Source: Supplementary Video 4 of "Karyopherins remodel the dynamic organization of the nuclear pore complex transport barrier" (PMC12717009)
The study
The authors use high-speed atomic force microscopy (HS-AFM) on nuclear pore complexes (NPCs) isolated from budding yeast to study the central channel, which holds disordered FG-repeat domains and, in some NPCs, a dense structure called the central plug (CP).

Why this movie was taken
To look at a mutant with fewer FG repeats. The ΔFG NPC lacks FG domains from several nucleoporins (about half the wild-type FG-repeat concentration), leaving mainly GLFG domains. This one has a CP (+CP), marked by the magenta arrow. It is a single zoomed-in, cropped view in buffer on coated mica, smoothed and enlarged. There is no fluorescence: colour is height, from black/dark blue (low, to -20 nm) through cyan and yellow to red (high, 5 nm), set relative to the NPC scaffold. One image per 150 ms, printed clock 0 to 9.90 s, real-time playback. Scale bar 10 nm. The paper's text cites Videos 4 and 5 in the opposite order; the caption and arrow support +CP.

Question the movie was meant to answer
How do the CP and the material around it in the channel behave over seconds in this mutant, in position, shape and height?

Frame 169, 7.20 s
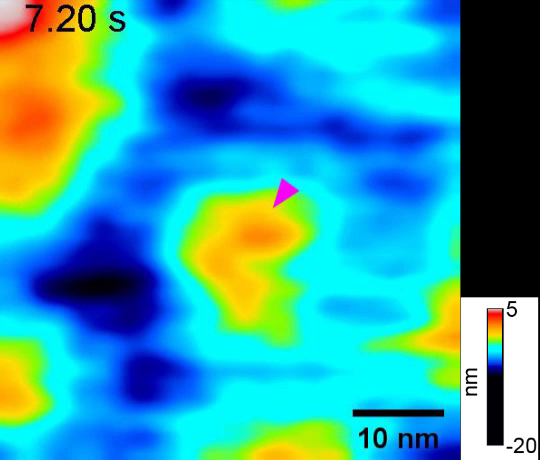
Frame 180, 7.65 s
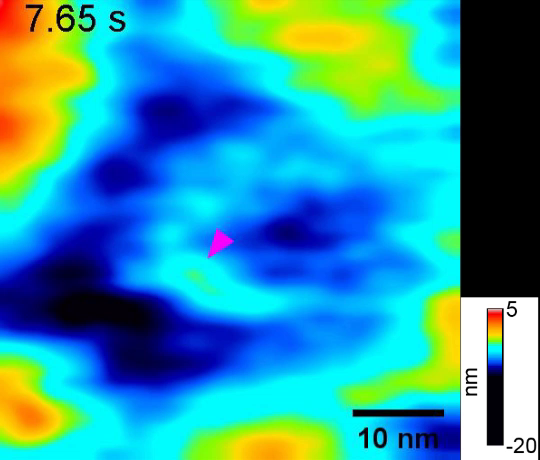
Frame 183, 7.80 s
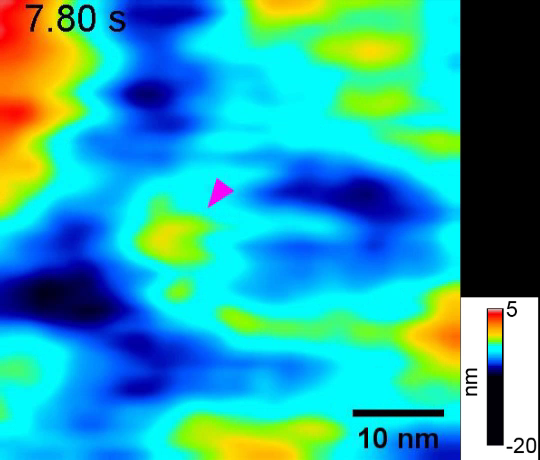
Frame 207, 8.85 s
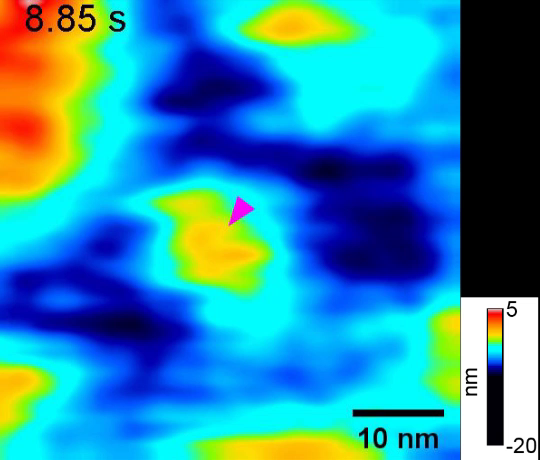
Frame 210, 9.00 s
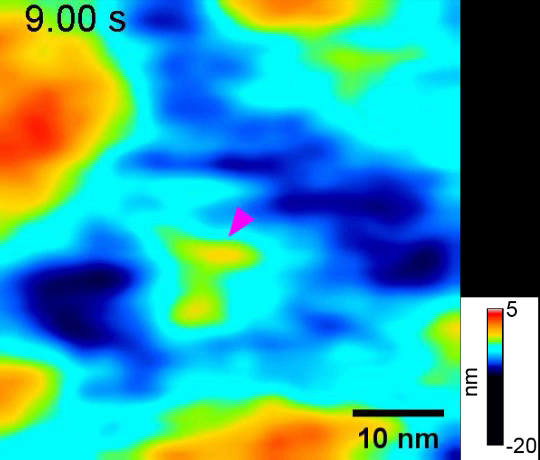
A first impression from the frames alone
Plug almost vanishes, returns small and displaced for about 1.5 s, then recovers in one image. Seen: at 7.65 s only a weak crest remains. A small mass returns at 7.80 s, and the plug is mostly low and nearer the large scaffold domain until 9.00 s, apart from a brief return at 8.25 s. By 9.15 s it is tall and more central. Earlier dips lasted one or two images, so this looks like a second, longer-lived state. Inference: the plug may exchange one set of multivalent FG contacts for another, or a loosely held karyopherin/cargo mass may become too mobile to image. The mass that returns need not be the same one. Mean rim height barely changes, so a uniform height offset is unlikely. Tip pushing is not excluded.

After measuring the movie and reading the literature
A low patch in a wandering nuclear-pore plug
For about 1.4 seconds the blob in the middle of this one nuclear pore looks low, small and 2-3 nm off to one side, but it was just as low in the first seconds of the film, and one event of this size cannot be told apart from a single wandering blob seen in slow snapshots.

The central plug of a nuclear pore is a soft clump of transport factors and FG domains. The first reader saw it nearly vanish at 7.65 s, return small and off-centre, and recover abruptly at 9.15 s, and proposed a longer-lived second state. Stated first: the test that would separate one state from two cannot decide on this movie. A nine-image state 1 SD away, the size of the real difference, is missed in 100 of 100 simulations.

The pixels support the sequence, in one event in one pore. In 67 distinct images, plug volume is 5 nm3 at 7.65 s, averages 112 nm3 from 7.80 to 9.00 s against 243 nm3 elsewhere, and rises from 44 to 416 nm3 between 9.00 and 9.15 s. Eight of nine images sit to the left, against 9 of 58 others. The shift is about 3 nm, or 2 nm after drift correction. Mean rim height hardly moves.

Its uniqueness in height is not supported. Two four-image runs in the first 1.4 s are just as low, though only 1 of those 8 images is at the left, and the deepest dip is at 6.90 s. Equally low windows are common in autocorrelated one-state surrogates (P 0.65 peak, 0.48 volume). Low and displaced together is less common: 0.015 for the best of seven combinations, 0.064 after correction. In the WT and Nsp1FGx2 plug movies, low spells recur but the combined pattern does not, 0 of 2.

The paper offers an ordinary explanation. Line scans of this mutant show the plug roaming some 20 nm either way within milliseconds, with dark gaps and 20-35 ms decay times, and the text warns that images are distorted by motion. A plug crossed in about 30 ms of each image (inference) would look tall, split, small or absent by turns. Against pure fast sampling, image order is not random, and plug area and flank recur at 0.9 s. So something slower exists, biological or instrumental; the scaffold shows it only weakly, and no force signal is available.

Replacement of the plug's mass is unlikely, since Kap95 leaves isolated pores with a half-life of 20 h, but no label tests it. I conclude that the event is most likely an extreme stretch of known plug motion sampled too slowly. A weak second state is not excluded; contact exchange is untested. Line scans lasting tens of seconds in several delta-FG pores, with the error signal recorded, would decide.

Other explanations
(1) Second, longer-lived off-centre state or exchange of FG contacts (about 15%). For: 8 of 9 images left, scan 0.015 uncorrected. Against: 0.064 corrected, 1 event, early low spells not displaced (1 of 8), left-and-tall images, volume+x+flank scan P 0.97 once the trend is removed. Contact exchange itself is untested.
(2) Slow tip, force, tilt or drift change (about 18%). For: flank falls through the movie, lower-left scaffold maximum 0.5 against 1.2 nm in the epoch; plug area correlates with rim x drift (0.46) and rim height (-0.46, partly built in because area is rim-referenced); the right scaffold maximum also has lag-6 correlation 0.36. Against: mean rim and line jitter unchanged, upper-left domain 3.35 against 3.74 nm (SD 0.50), and rim, rim drift and upper-left domain show no significant recurrence. Force and error signals are not supplied.
(3) Loss and replacement of karyopherin or cargo mass (about 2%). Against: movie is in buffer, volume returns from 3 to 256 nm3 in one image (6.90-7.05 s) as well as at 9.15 s, and endogenous Kap95 leaves isolated pores with a 20.1 h half-life (Extended Data Fig. 4). That is an ensemble value for non-mutant pores; no label here, so identity is untested.

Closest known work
Nearest: PMC12717009 (source, opened). Same plug mobility, dark gaps and positions in the same mutant, at milliseconds; differs in showing no second-scale epoch. What is left as new is only a possible second-scale wander in one pore. PMC6238600 (opened): AFM of Xenopus pores, central-channel shapes read as metastable FG-Nup states; static over images 17 min apart, no plug flicker. PMC12143695 (opened): meeting report of the same lab's plug and transient voids, plus simulations where Kap95 binds a scaffold-side GLFG ring most strongly. PMC12804285 was found in search, not opened.

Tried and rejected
First height run had missing-value errors; its volume, centroid and drift columns were discarded and redone in a check. Repeated frames: playback padding, 67 distinct images. The first BIC power check resampled images with duplicates and called two states in 72% of joint nulls, so it was replaced by Gaussian draws. My first version leaned on BIC as evidence for one state; that is withdrawn for a weak state. The far-flank drop as an epoch marker was rejected after detrending. The 0.9 s recurrence is present before 7.50 s too (area r 0.45), so it is not a feature of this epoch; its cause is untested.

